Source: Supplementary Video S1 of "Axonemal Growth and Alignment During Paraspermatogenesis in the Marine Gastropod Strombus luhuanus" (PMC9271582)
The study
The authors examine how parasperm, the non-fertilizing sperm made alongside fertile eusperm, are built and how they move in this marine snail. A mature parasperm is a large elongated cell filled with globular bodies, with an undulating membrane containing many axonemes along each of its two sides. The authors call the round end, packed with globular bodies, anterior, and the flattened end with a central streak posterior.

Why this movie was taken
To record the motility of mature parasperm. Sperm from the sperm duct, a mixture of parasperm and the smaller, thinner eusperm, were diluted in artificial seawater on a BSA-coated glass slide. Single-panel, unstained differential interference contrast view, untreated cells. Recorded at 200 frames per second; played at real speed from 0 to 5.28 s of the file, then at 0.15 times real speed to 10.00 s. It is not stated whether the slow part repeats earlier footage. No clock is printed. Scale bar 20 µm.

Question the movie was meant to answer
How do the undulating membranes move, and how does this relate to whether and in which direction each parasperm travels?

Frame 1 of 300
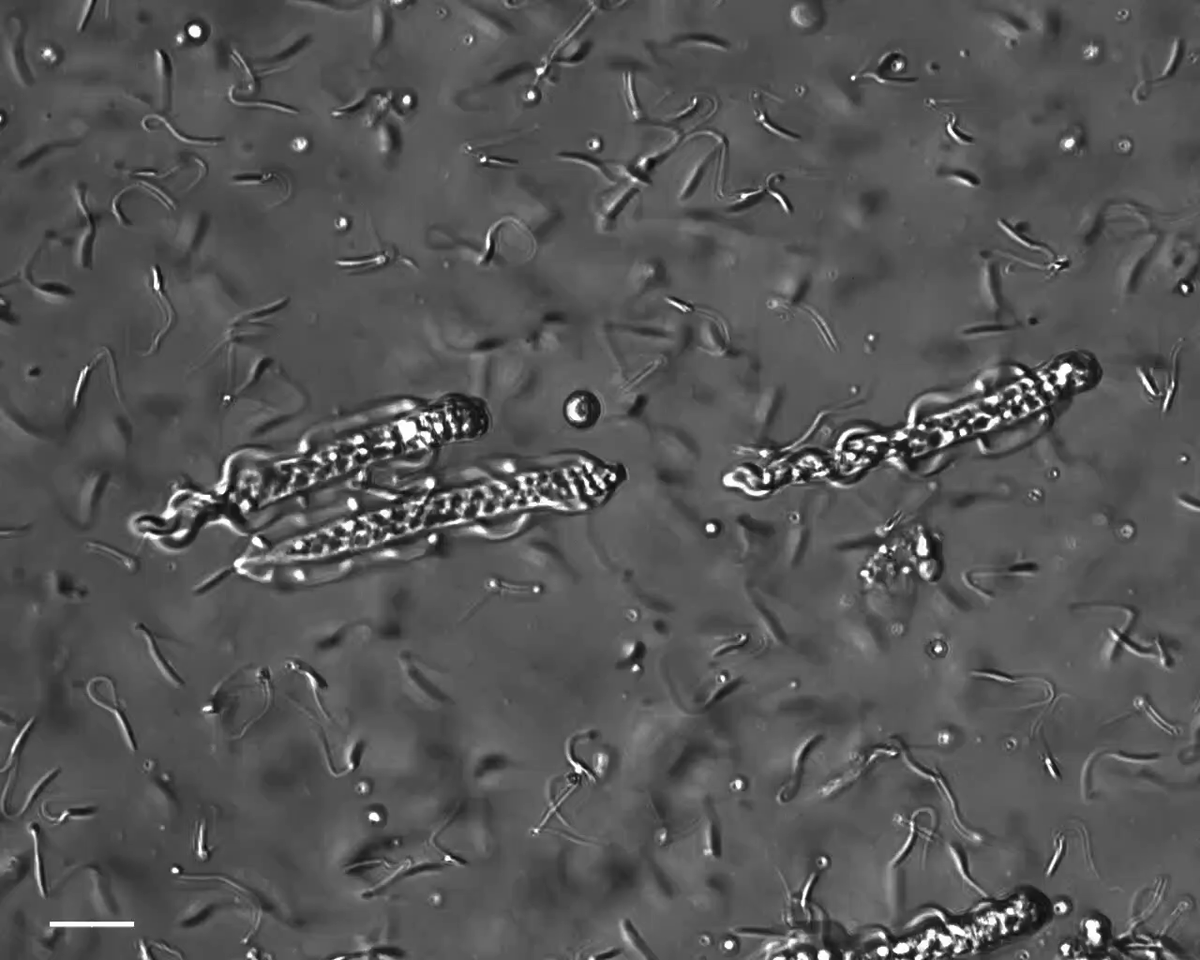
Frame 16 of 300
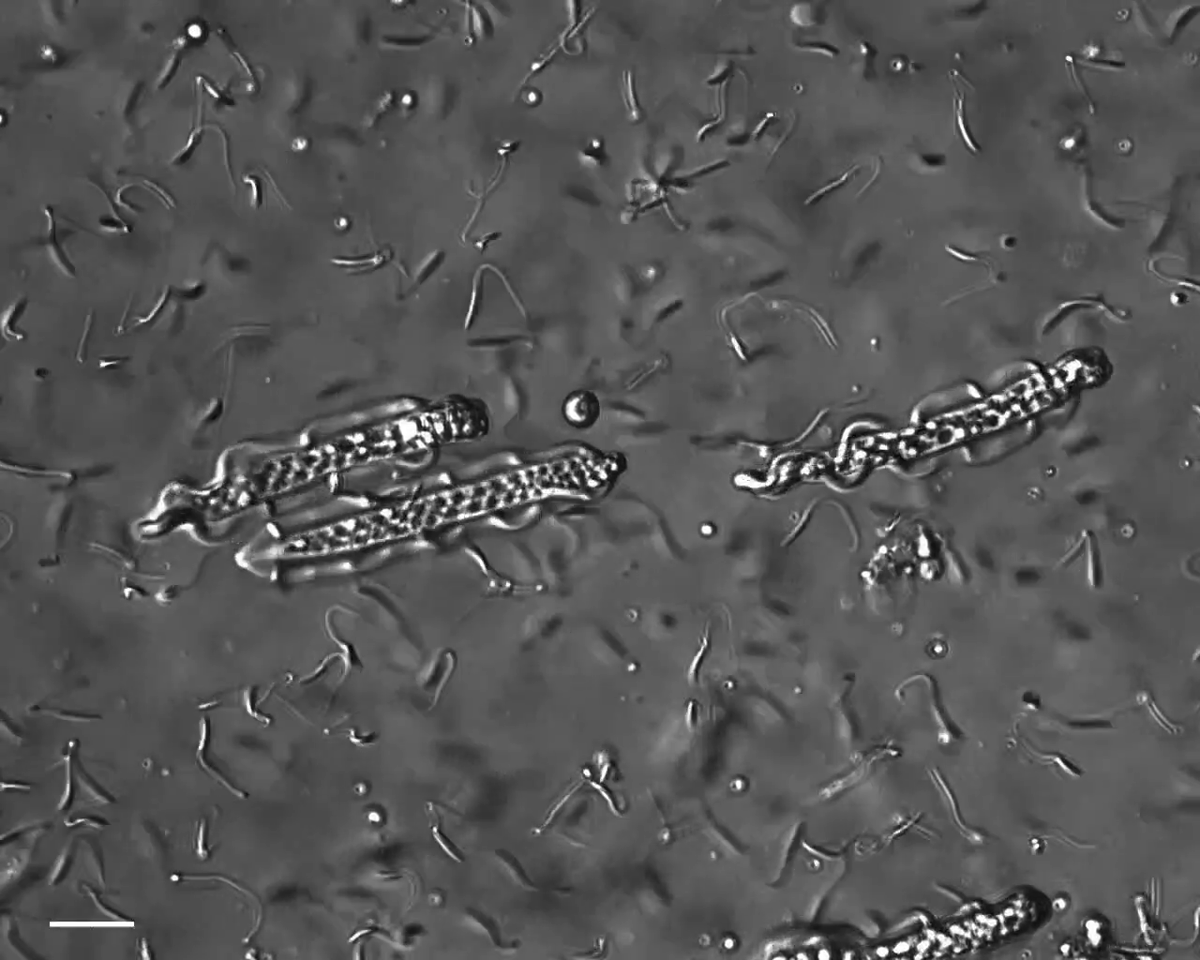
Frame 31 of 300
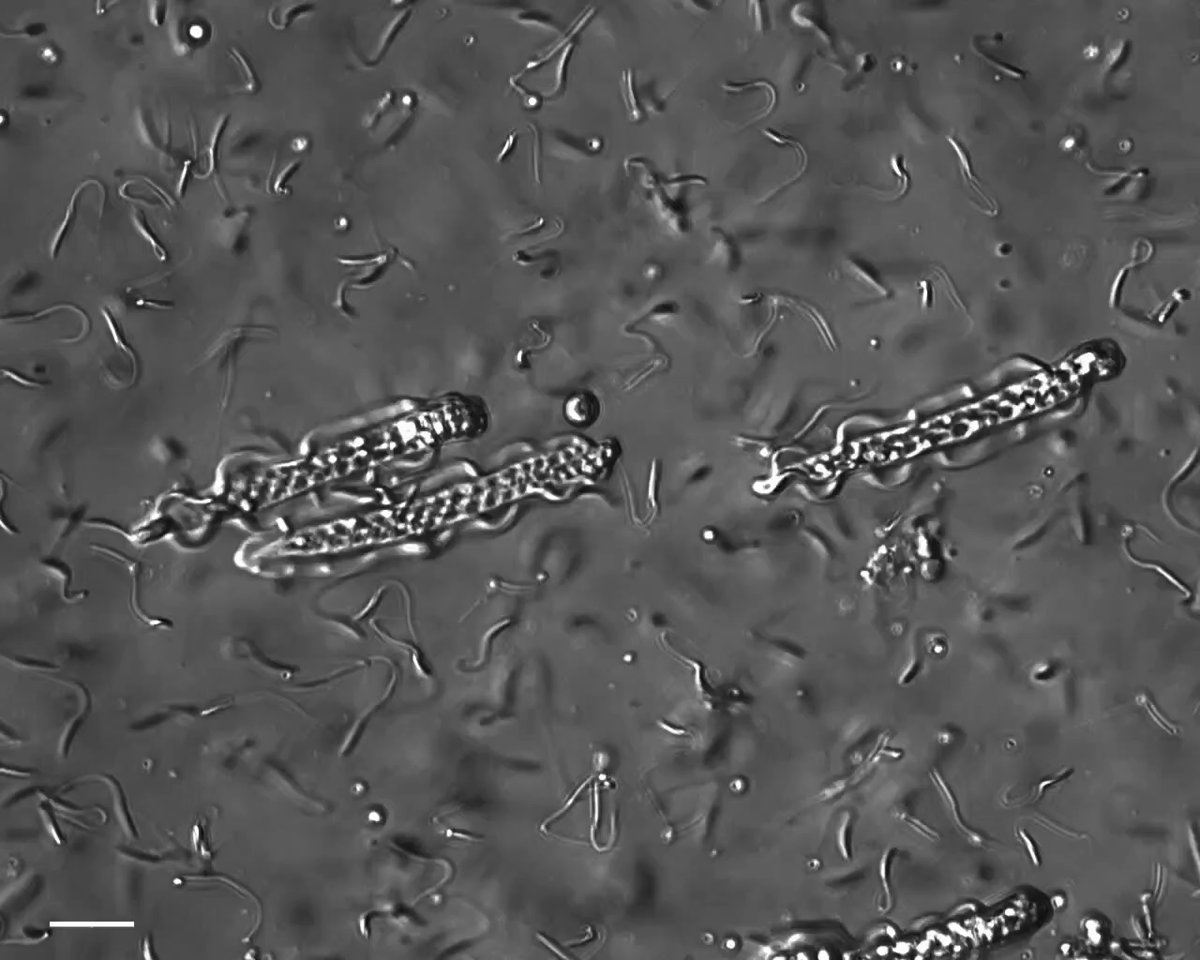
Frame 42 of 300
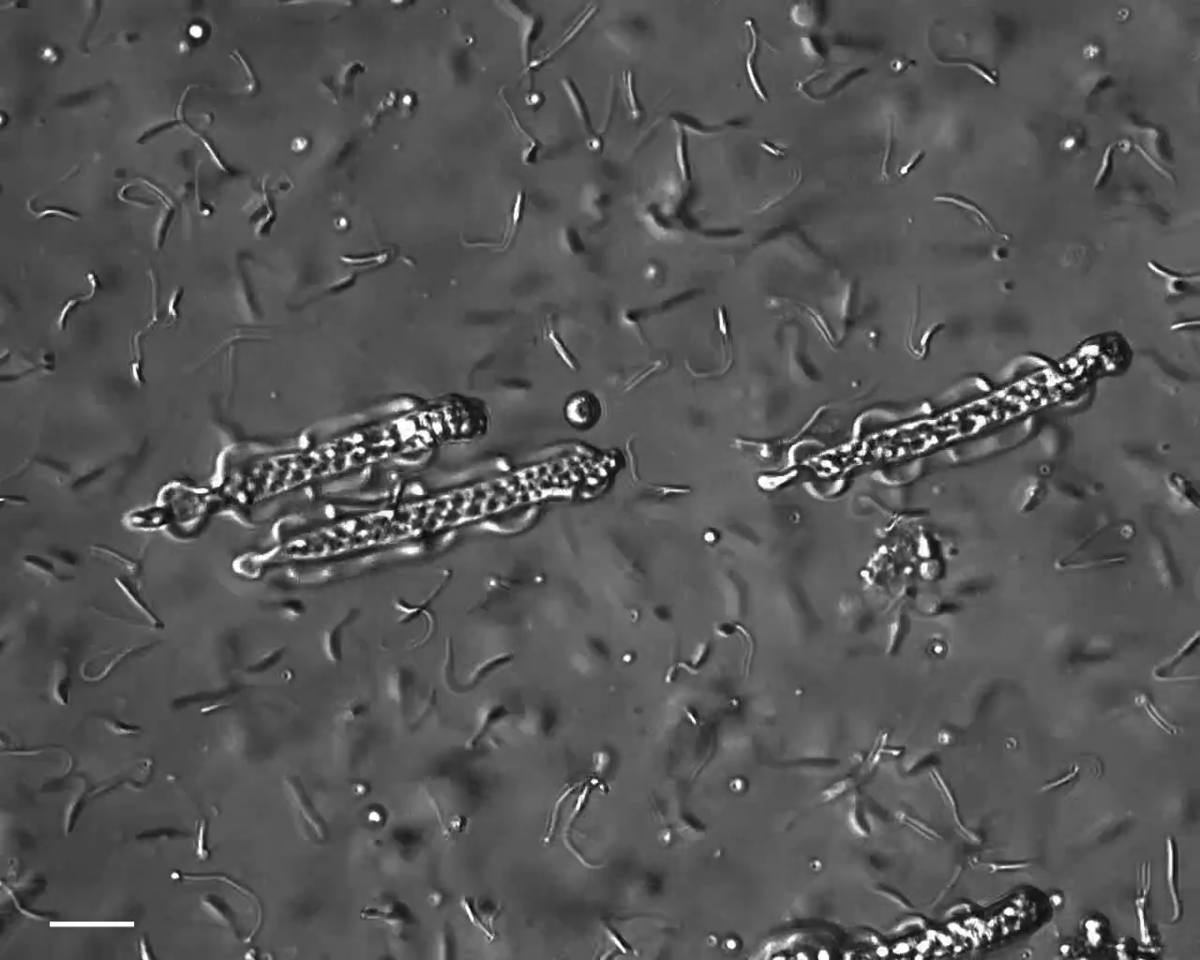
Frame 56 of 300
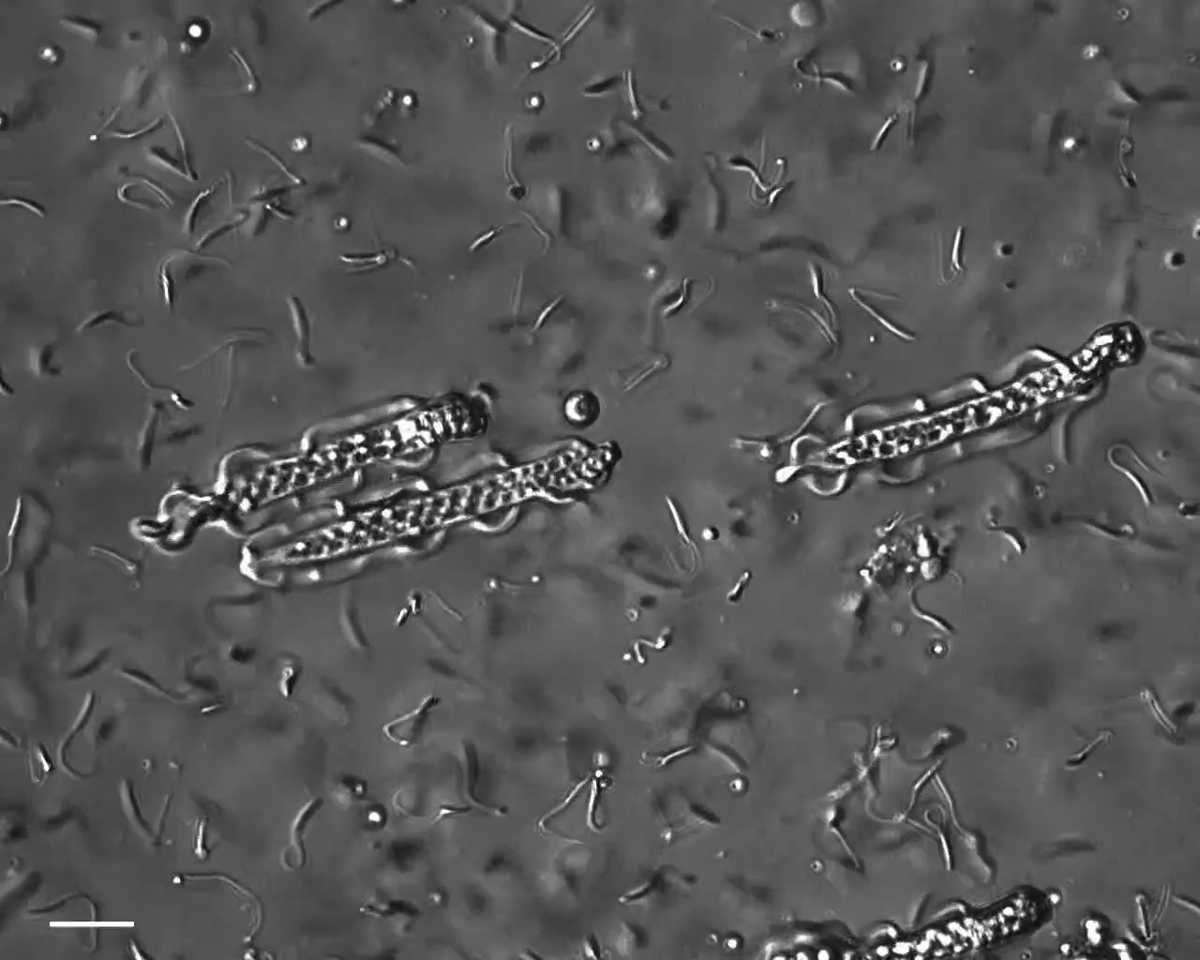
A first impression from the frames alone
A twisted domain appears to sweep slowly from anterior to posterior, separate from the faster membrane waves. In frame 1 the posterior half of this cell is twisted and its front half is straight. The boundary recedes toward the tail and the core is almost straight by about frames 36-46. A new narrow, wavy zone appears behind the anterior at about frames 56-67, reaches mid-cell by about 108-128 and the tail by about 162. My rough reading of the boundary gives an average of about 20-30 µm/s, slower than the folds at about 45 µm/s, with uneven pace. An old domain leaving at the tail before a new one enters at the front suggests a recurring packet of twist moving through the cell, not random bending. One guess is that the two membranes have slightly different beat frequencies or spacings, so their phase relation drifts. Where that relation reaches some value, the flexible core would be torqued, and the twist zone would be the slow envelope of two faster waves. The movie shows at most one full entry, so recurrence is not proven.

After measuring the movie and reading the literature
Slow head-to-tail shape change in one parasperm
In one travelling snail parasperm, a border between a straight, broad body and a narrow, wavy body moves slowly from head to tail beneath faster ripples of its side fins, but whether the cell is rolling onto its edge or coiling is untested.

Two limits come first. The moving border is seen in one of three parasperm measured in this movie and in neither of the other two movies. And the direct test for rolling did not find it.

What is seen is solid for that one cell. Folds run along both fins from head to tail. Beneath them the look of the body changes more slowly. In frame 1 the rear is narrow and wavy and the front broad and straight. The straight state spreads to the rear, then from about frame 60 a narrow wavy state enters at the head and reaches the tail by about frame 160. Granule-texture persistence, measured along the straightened cell, shows borders moving tailward at 14.3 ± 2.9 and 13.1 ± 0.6 µm/s. Width gives 14.6 ± 1.2 for the second but 6.8 ± 2.4 for the first, and texture variance gives 8.4 and no significant trend, so the first speed is uncertain. Folds run at 41-65 µm/s and are not aliased. The upper trapped cell has a similar border that stays still, 0.1 ± 0.3 µm/s, which argues against a measurement artefact.

What it means is open. The paper's lateral views of this flat cell are narrow and wavy (Figs 3H, 4F, 12A), so a gradual head-led roll from face to edge remains my best reading, at about 0.4. Against it, granules show no significant sideways drift at the border, although an injected drift is recovered. A sharp quarter turn is therefore unlikely. Fins that seem to wrap the core favour coiling. The trapped cell, flat in front and wavy at its free tail, suggests that contact with the glass may decide which parts stay flat. There is no height or contact imaging to separate these.

The proposed cause, slow phase drift between fins, is not supported: which edge is faster reverses between the first 0.6 s and the whole record, and phase near the border has the same mean as farther away. That test is incomplete in edge-on stretches. Recurrence is unproven: one full passage and the end of another.

The source paper is the nearest known work. Its Fig 5 contains the first border but numbers only folds, and the passages searched mention neither roll nor twist. Sparse rolling and its loss on attachment are known in mouse sperm, and roll under a faster beat in human sperm and trypanosomes. What is left as new is the slow border, measured in one cell.

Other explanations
(1) Helical coiling or a travelling twist packet without net roll. For: wrapping look, core rocking at beat rate, no net transverse drift. Against: lateral views look the same. About 0.27.
(2) Settling on and leaving the glass: parts held flat look straight, free parts roll or coil. For: the upper trapped cell has a flat front and a wavy free tail with a fixed border; the paper reports trapping at the glass. Against: the straight part glides at 7 µm/s, so it is not stuck. No contact imaging. About 0.2.
(3) First reader's fin phase-drift envelope. For: edges slip in phase; mean rates 2.65 v 2.52 Hz. Against: order reverses in the first 0.6 s, 2.44 v 2.74 Hz; phase just ahead of front 2 is 142 deg (concentration 0.86) but 139 deg (0.32) farther off; straight body near 180 deg does not twist. Incomplete test, as edge outlines in the wavy zone need not be the two fins. About 0.08.
(4) Focus, tilt or measurement artefact. For: Video3's tail is defocused. Against: granules are sharp on both sides in the main movie; width and texture agree on front 2; the trapped cell's border stays still. About 0.05.

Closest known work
Nearest: PMC9271582 (source, passages and figures opened): same cell, first border visible in Fig 5 but undescribed; new is front 2, the measured slow speed and the fixed border in a trapped cell. 
PMC13657279 (passages opened): same species, fin wave direction under Ca and K; no roll or twist front in the passages found. 
PMC4354980 (passages opened): mouse sperm roll, some only sparsely, and surface tethering prevents rolling; similar link of roll and attachment, but one flagellum and no head-to-tail border in the passages read. 
PMC8249298 (passages opened): human sperm rolling traces a twisted ribbon, with torsion waves at beat scale. 
PMC12136433 (passages opened): trypanosome rotates at about 2.7 Hz under a 20.5 Hz beat. 
PMC7481709 (passages opened): torsional waves over 90 deg in flattened sea snakes, a large-scale analogue.

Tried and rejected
Roll by transverse granule drift: no significant drift at front 2; the injected control works up to 40 px headward, but farther toward the head the measure is unreliable. Repeat in Video3: no consistent front at lags 6, 16, 30. Repeat in Video2: none. Texture variance as border marker: spoiled by axis jitter after about frame 154, no significant front 1. Steady fin-frequency difference: order reverses. Special phase value at the border: same mean farther away. Video3 granule energy: confounded by defocus and label. First slow-section kymograph: axis off by about 20 px, redone. 2D spectrum failed on an array-size error.

